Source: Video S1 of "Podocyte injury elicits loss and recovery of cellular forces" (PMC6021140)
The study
The authors use elastic resonator interference stress microscopy (ERISM) to map the forces that cultured podocytes, the filtration cells of the kidney, exert on the surface beneath them, and test how a chemical injury model, puromycin aminonucleoside (PAN), affects these forces.

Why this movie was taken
It is the PAN-addition recording for human LY podocytes, differentiated for 12 days at 37°C on a soft, collagen IV-coated ERISM substrate (apparent stiffness 6.8 kPa). PAN was used at 25 µg/ml. Left: phase contrast. Right: ERISM displacement map of the same field, with no fluorescent marker; colour gives vertical substrate displacement from -1000 nm (black/purple, presumably pushed down) through 0 (orange) to +1000 nm (yellow/white, presumably pulled up). The volume by which a cell indents the substrate is used as a proxy for its total force. One frame every 30 min; the printed clock runs from 0.0 to 16.0 h, apparently from PAN addition. Scale bar 50 µm. The blank strip at the left of the last frame is probably from image alignment.

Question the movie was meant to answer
Do the cell's shape, spread area, attachment and substrate displacement change during PAN treatment, and if so when and how?

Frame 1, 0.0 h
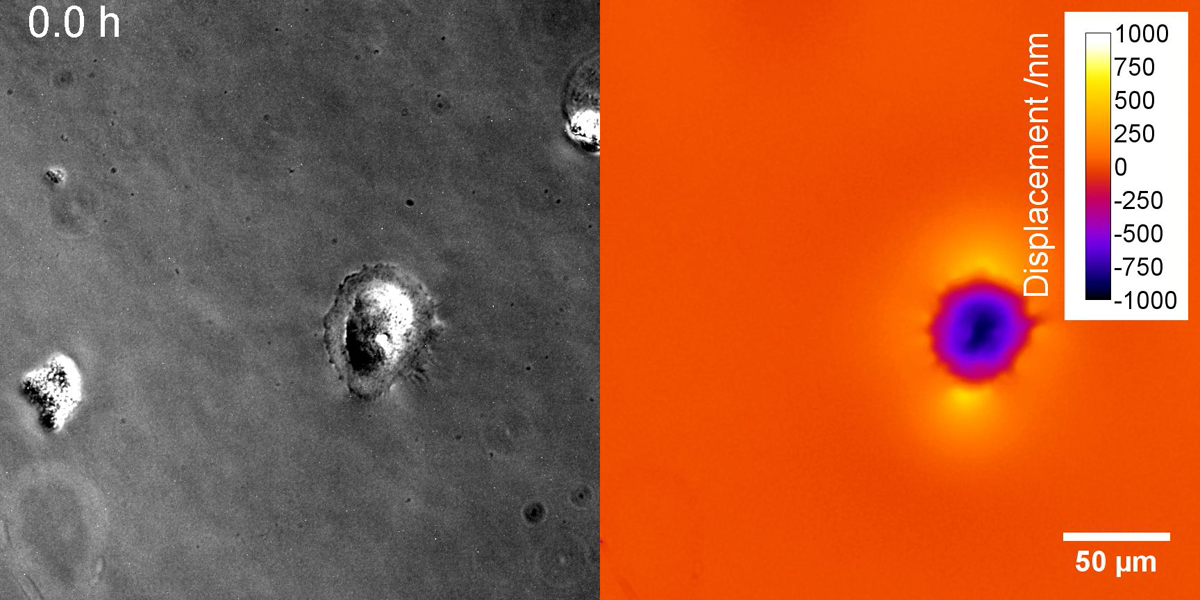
Podocytes wrap the kidney's filtration capillaries and must hold onto the basement membrane against blood pressure and flow. In culture, as in other adherent cells, actomyosin pulls inward on integrin adhesions, here to collagen IV. An elastic substrate responds by rising where adhesions pull at the cell edge and sinking beneath the cell body, so indentation volume can serve as a proxy for total force (PMC12159891). PAN, an aminonucleoside used to model podocyte injury, probably acts through oxidative stress and actin disruption; the experiment asks whether grip and contraction change before, with or without loss of shape.

At the start, the central podocyte is attached and contracting strongly. It has a thick, phase-bright body surrounded by a thin, ruffled lamella, about 55 by 65 µm overall, with short spikes along one flank that could be filopodia or retraction fibres. Beneath it the substrate sinks by up to about 900 nm, while lifted zones at two opposite ends suggest that tension runs mainly along the cell's long axis. The pit's toothed rim probably marks discrete adhesions. The granular, compact body nearby does not measurably deform the substrate, so it is probably a dead or poorly attached cell. The legend hides any force from the cell at the field's edge. This is the baseline, presumably before PAN has had time to act.

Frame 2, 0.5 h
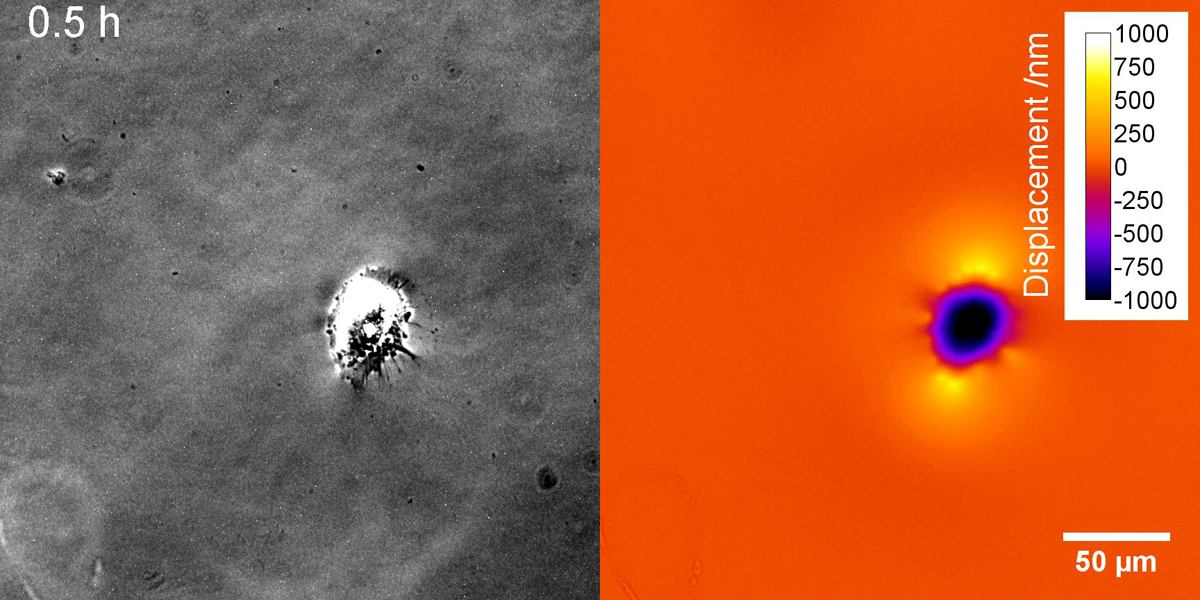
Within half an hour the podocyte contracts and pulls in its margin while still holding the substrate. The thin lamella is largely gone, the body is more compact and phase-bright, and straight fibres radiate from the flank that already bore spikes. These are probably retraction fibres, membrane tethers left on adhesions as the edge withdraws.

Beneath the cell, the pit narrows but deepens to the scale's lower limit, and the lifted poles strengthen. Rounding through lost adhesion alone should relax the substrate, so actomyosin is probably pulling harder on fewer, more concentrated adhesions. Total force has at least held and has probably risen: even with the deepest part of the pit off scale, the visible indentation volume is no smaller than before.

RhoA–myosin activation could drive this, but so quick a response might reflect medium exchange, cooling or shear as well as PAN. The granular body and the edge cell have disappeared, perhaps washed away during drug addition, which fits weak attachment of the granular one.

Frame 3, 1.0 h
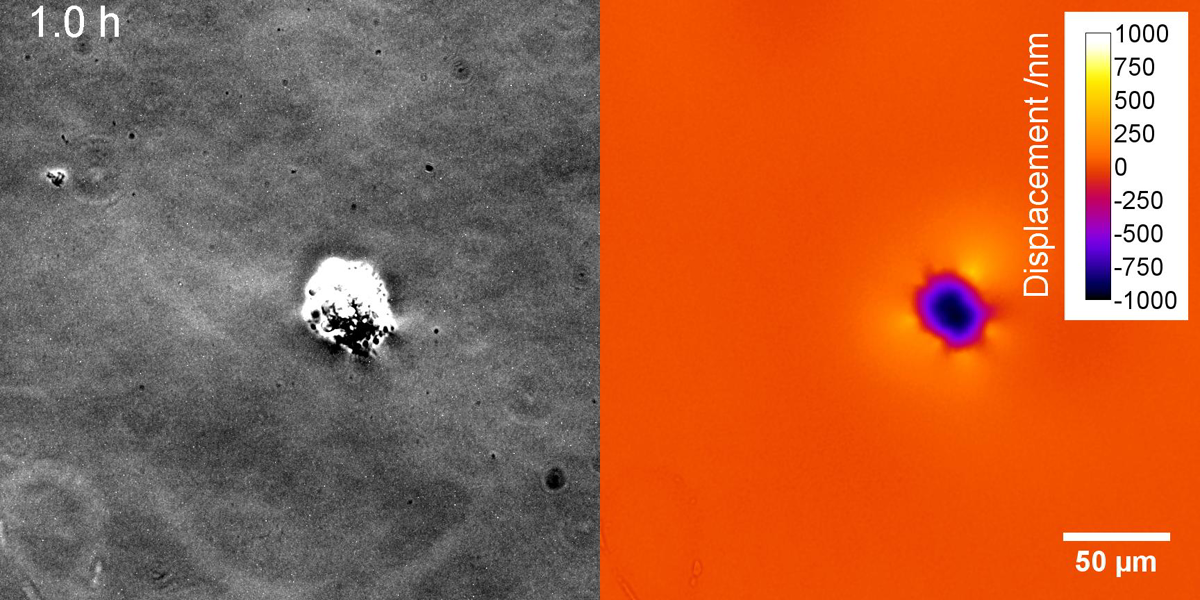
The podocyte is now losing grip and passing less force to the substrate. The retraction fibres on its lower flank have largely gone, and the body has drawn up into a thicker, rounder mass. Cell and pit have both shifted about 10 µm away from that flank, as expected if adhesions there let go and the remaining tension pulled the cell toward its surviving anchors.

Unlike the previous interval, the pit is now both narrower and slightly shallower, so indentation volume, and with it total force, has probably fallen. The two strong lifted poles have weakened, leaving several small lifted spots around the rim. The cell therefore still pulls through scattered adhesions, but without a dominant tension axis.

Adhesion loss, weaker actomyosin contraction or both could explain this. The rounded structures at the margin may be blebs or vacuoles, perhaps a sign of stress. One cell without a control cannot separate PAN from handling.

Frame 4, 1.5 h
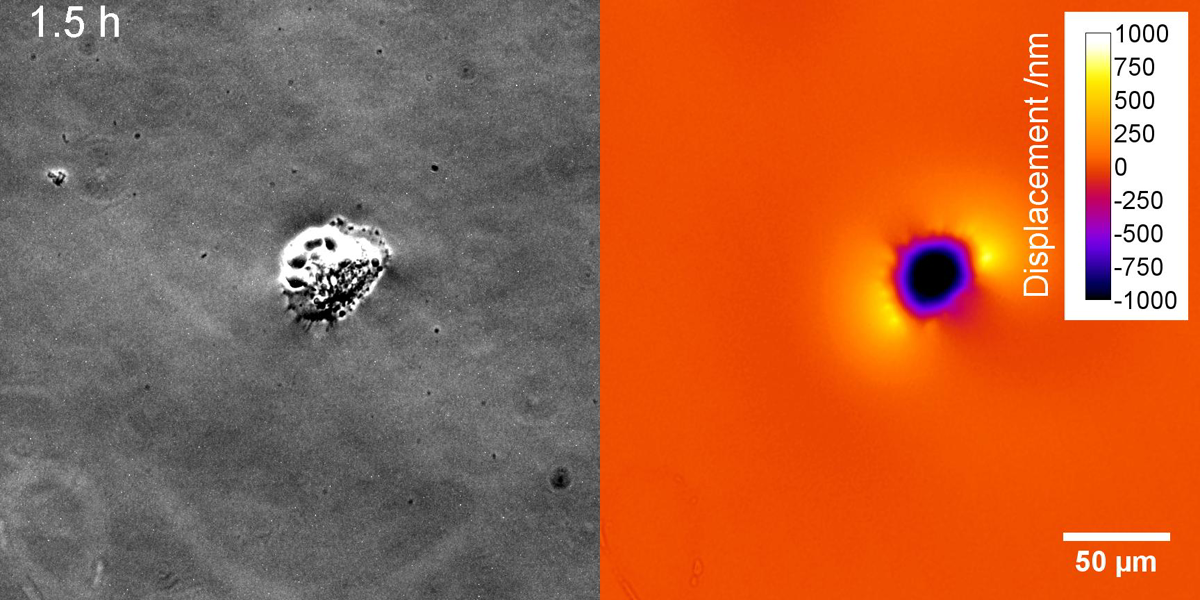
The podocyte regains its grip and pulls harder again, so the loss of force at 1.0 h was a transient slip rather than the start of steady detachment. The pit is wider and its floor again reaches the scale limit, so indentation volume, and with it total force, has almost certainly risen. Strong lifted zones have returned at two opposite ends, restoring a dominant tension axis. A thin margin re-emerges near one lifted end and short spikes near the other, which suggests that new or reinforced adhesions now carry actomyosin tension.

The cell has also moved about 18 µm with its pit, continuing away from the flank that let go, while nearby debris stayed put. Little lift remains on the trailing side, consistent with weak anchorage there. Cycles of release, re-adhesion and contraction could produce this movement. The large dark patches in the body may be vacuoles or surface folds. So far, the cell remains contractile and motile in PAN.

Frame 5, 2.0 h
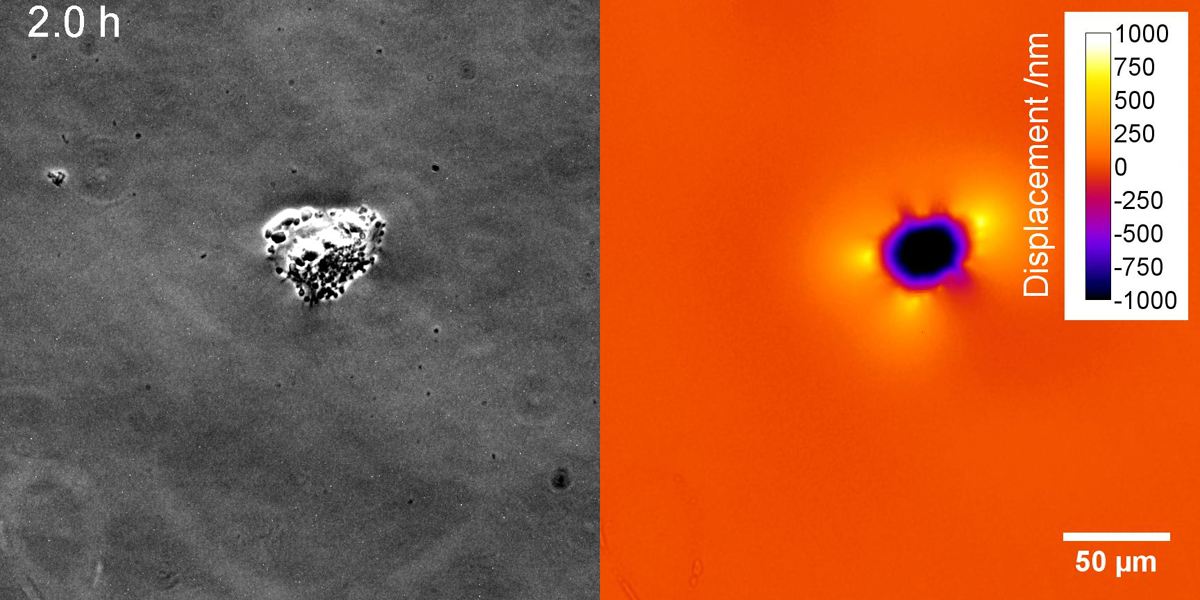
The podocyte keeps contracting strongly but now spreads its pull over three anchors instead of one main axis. One of the two lifted poles has given way to two separate spots, and all three spots now lie at the corners of a newly triangular cell. Actomyosin tension between a few strong adhesion clusters could produce this shape, with the margin drawn in where anchorage is weaker. The pit is slightly elongated but of similar size, its floor still off scale, so total force has probably held; the map cannot rule out a modest change.

The cell and its pit have moved about another 12 µm in roughly the same direction, tapering toward the rear anchor. Small sunken teeth along the front may mark new contacts there. Anchors are evidently being remodelled without collapse of force. Rounded phase-dark structures now crowd much of the margin, possibly blebs or vacuoles, so surface stress may be growing while grip persists.

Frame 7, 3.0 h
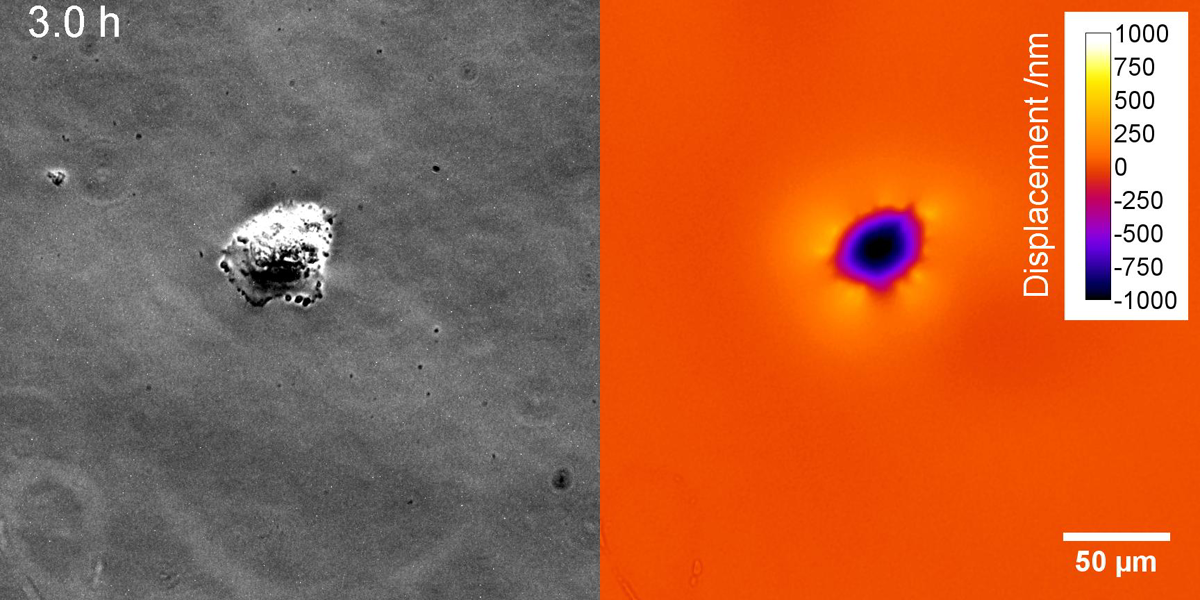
The podocyte is still attached and moving, but it now passes less force to the substrate, mostly in the second half of this hour. Tension first spreads from three strong anchors to several weaker ones around the rim while the pit stays deep. The off-scale floor then shrinks to a small core and the lifted spots fade, so indentation volume, and with it total force, has very probably fallen.

Unlike the loss at 1.0 h, this drop comes without rounding. The cell lays out a thinner margin along its former trailing side, and its overall extent is little changed. Lower actomyosin contractility would explain both, since relaxed myosin tension favours spreading; weaker, newly formed adhesions are another possibility. The cell and pit move about 20 µm and turn sideways, suggesting that its front and rear are being reset.

Dark rounded structures are fewer over the body and persist as beads at the edge, so surface stress is not simply growing. Given the earlier recovery, this could be another fluctuation rather than PAN-driven decline.

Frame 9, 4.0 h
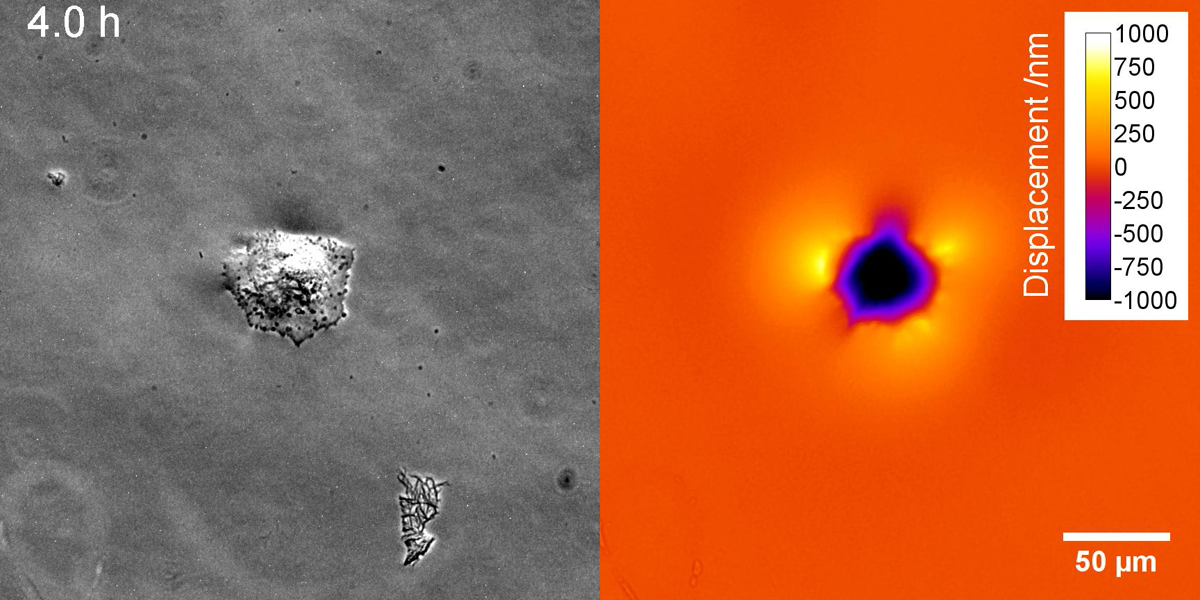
The podocyte recovers its force and reverses direction, so the drop at 3.0 h was another fluctuation rather than the onset of PAN-driven decline. The pit enlarges steadily, its off-scale core expands, and strong lift returns at two opposite flanks, with a weaker spot toward the front. Indentation volume, and hence total force, has therefore almost certainly risen.

The cell also spreads modestly, so renewed actomyosin tension is probably acting through more or stronger adhesions. Cell and pit advance about 14 µm toward the thin margin laid out earlier, suggesting that this margin has become the new front, now broad and edged with small dark beads. The rear is straight and taut between corners near the strong anchors, and a tongue of substrate sinks just behind it. Strong pulling across a poorly anchored edge might fold the gel there.

The fibrous body that appears farther away leaves the substrate flat, so it is probably drifting debris or a dead remnant.

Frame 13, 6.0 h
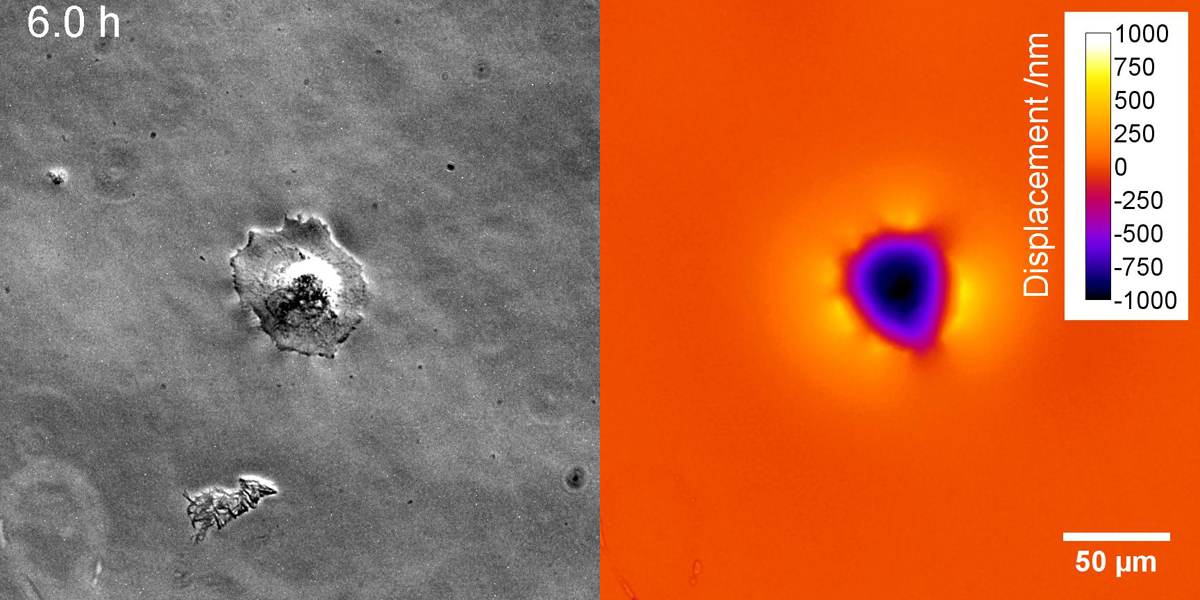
The podocyte first builds its strongest pull so far, then eases it while spreading and sharing its grip among more anchors. From 4.0 to 5.0 h the pit elongates, its off-scale floor enlarges and the lifted flanks stay strong; indentation volume rises by at least a fifth to a peak at 5.0 h. The cell is therefore fully contractile five hours into PAN.

The cell then grows from about 55 to 68 µm along its front–rear axis, largely by extending a scalloped lamella over its former rear in the last hour. The sunken tongue there persists through 5.0 h, shrinks as the lamella appears, and is replaced by lift at 6.0 h. This supports the idea that the rear had been poorly anchored and now has adhesions under tension.

The pit widens as it shortens, and only in the last half hour does its floor rise markedly and the strongest lift fade. Total force has fallen by more than a tenth from its peak, since the visible volume drops even though less of the pit is off scale. Lower actomyosin tension could explain this; a broader spread of load may explain part of the shallower floor.

Net movement slows to about 10 µm, consistent with weaker front–rear polarity. The dark beads have largely cleared, so surface stress is not accumulating visibly. After 6 h in PAN, spread area and attachment are preserved.

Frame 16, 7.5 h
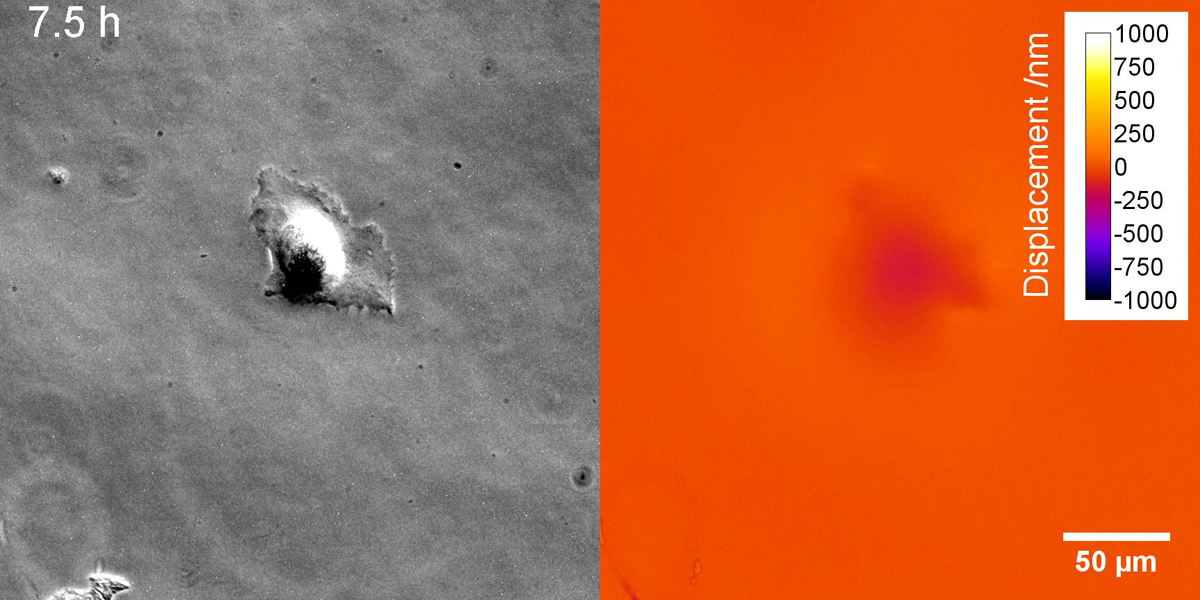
The podocyte loses most of its pull on the substrate while it is still well spread. The pit floor rises from about −1000 nm to about −500 nm by 6.5 h, halves again to about −250 nm by 7.0 h and reaches roughly −150 nm by 7.5 h. Several lifted spots persist at 6.5 h, are barely visible at 7.0 h and have gone by 7.5 h. The pit widens only slightly at 6.5 h and then shrinks, so indentation volume falls by nearly 80% in 1.5 h. Total force has clearly collapsed, and simple load sharing cannot account for it.

The lamella stays broad through 7.0 h, so reduced actomyosin contraction or poorer force transmission through adhesions probably comes before loss of shape. Only then does the lower margin withdraw, leaving an angular cell with two corners and short spikes, probably retraction fibres. A shallow, blurred depression beyond that edge may be substrate still relaxing.

This is the deepest force loss so far. PAN could be responsible, but earlier drops reversed, so recovery remains possible.

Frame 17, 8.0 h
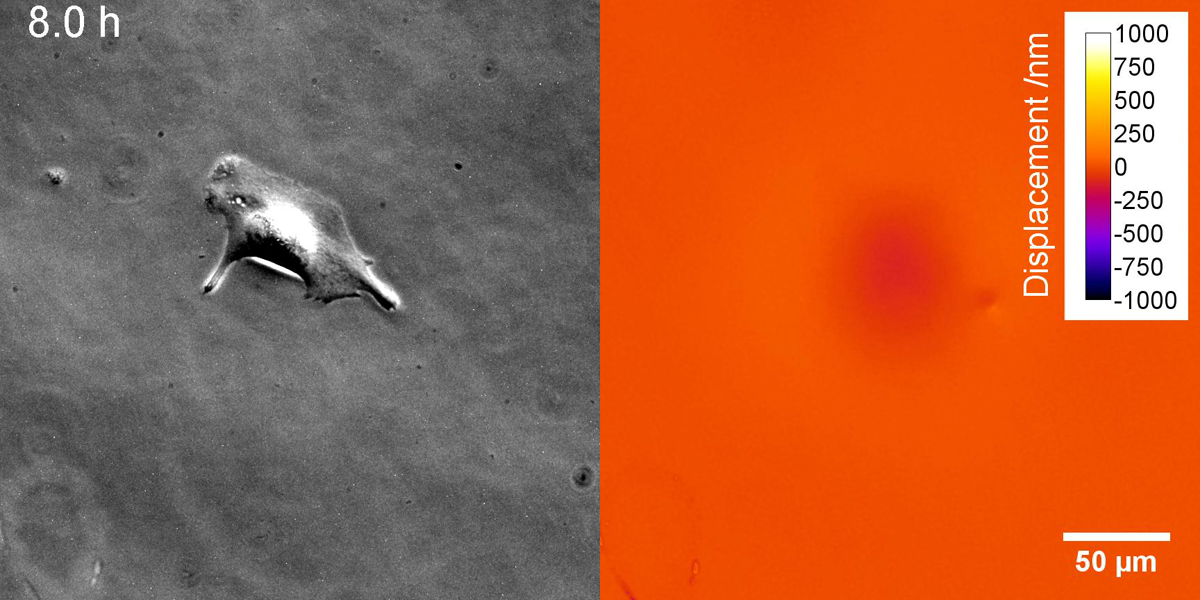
The podocyte remodels into an arched, elongated shape while exerting very little measurable force, so it is weakly contractile or weakly coupled to the gel but still motile. Its far corner stays fixed and narrows into a tail. The opposite end advances about 20 µm, and a slender process reaches beyond the cell's old footprint, so this process is not simply a retraction fibre. The margin between the two supports pulls into a smooth, concave arc, a shape that suggests residual cortical or actin-cable tension between anchors.

Beneath it, the angular pit has become smooth and rounded, only about 115 nm deep. It remains where the cell body was, rather than following the advance, which supports the idea that it is partly slow gel relaxation; active force is probably lower than its depth implies. A small dip just inside the tail tip, with at most slight lift beyond it, marks one remaining loaded anchor, with no comparable signal beneath the new process.

Failing force transmission or reduced myosin activity could explain this. PAN remains a plausible cause, but recovery is still possible.

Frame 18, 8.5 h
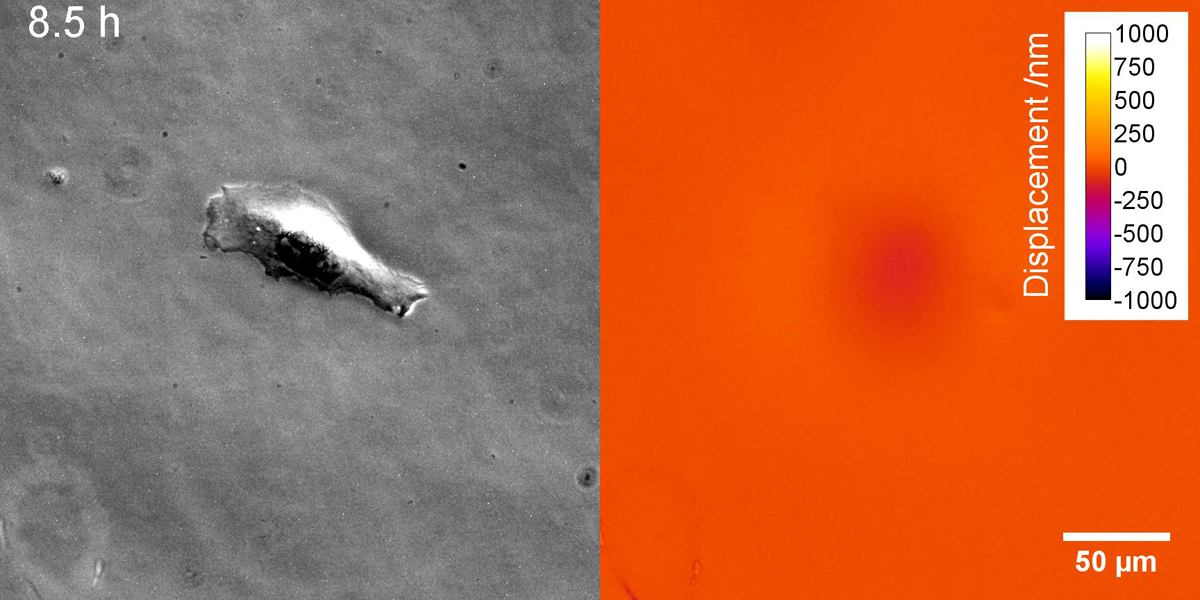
The podocyte abandons its slender process and straightens into a spindle, still about 105–110 µm long and attached, but with almost no measurable pull. The process and the arc beside it are gone, leaving an irregular lower margin. Because the substrate never lifted beneath the process, its adhesions were probably weak or short-lived.

The former tail is not simply trailing: its tip advances about 10 µm and broadens into a forked end. The opposite end stays broad and ruffled, so the cell is still remodelling both ends. The small loaded spot at the old tail tip has faded to a trace, probably as that anchor released or was replaced.

The pit stays in place and loses only a little depth, to roughly 105–110 nm, although the body shifts about 12 µm toward the former tail. It now extends well beyond the lower margin, so much of it is probably residual gel deformation. Its slow fading implies slow relaxation of the gel, making it a poor measure of current force. Protrusion and contractile loading therefore appear uncoupled, with no sign of recovery yet.

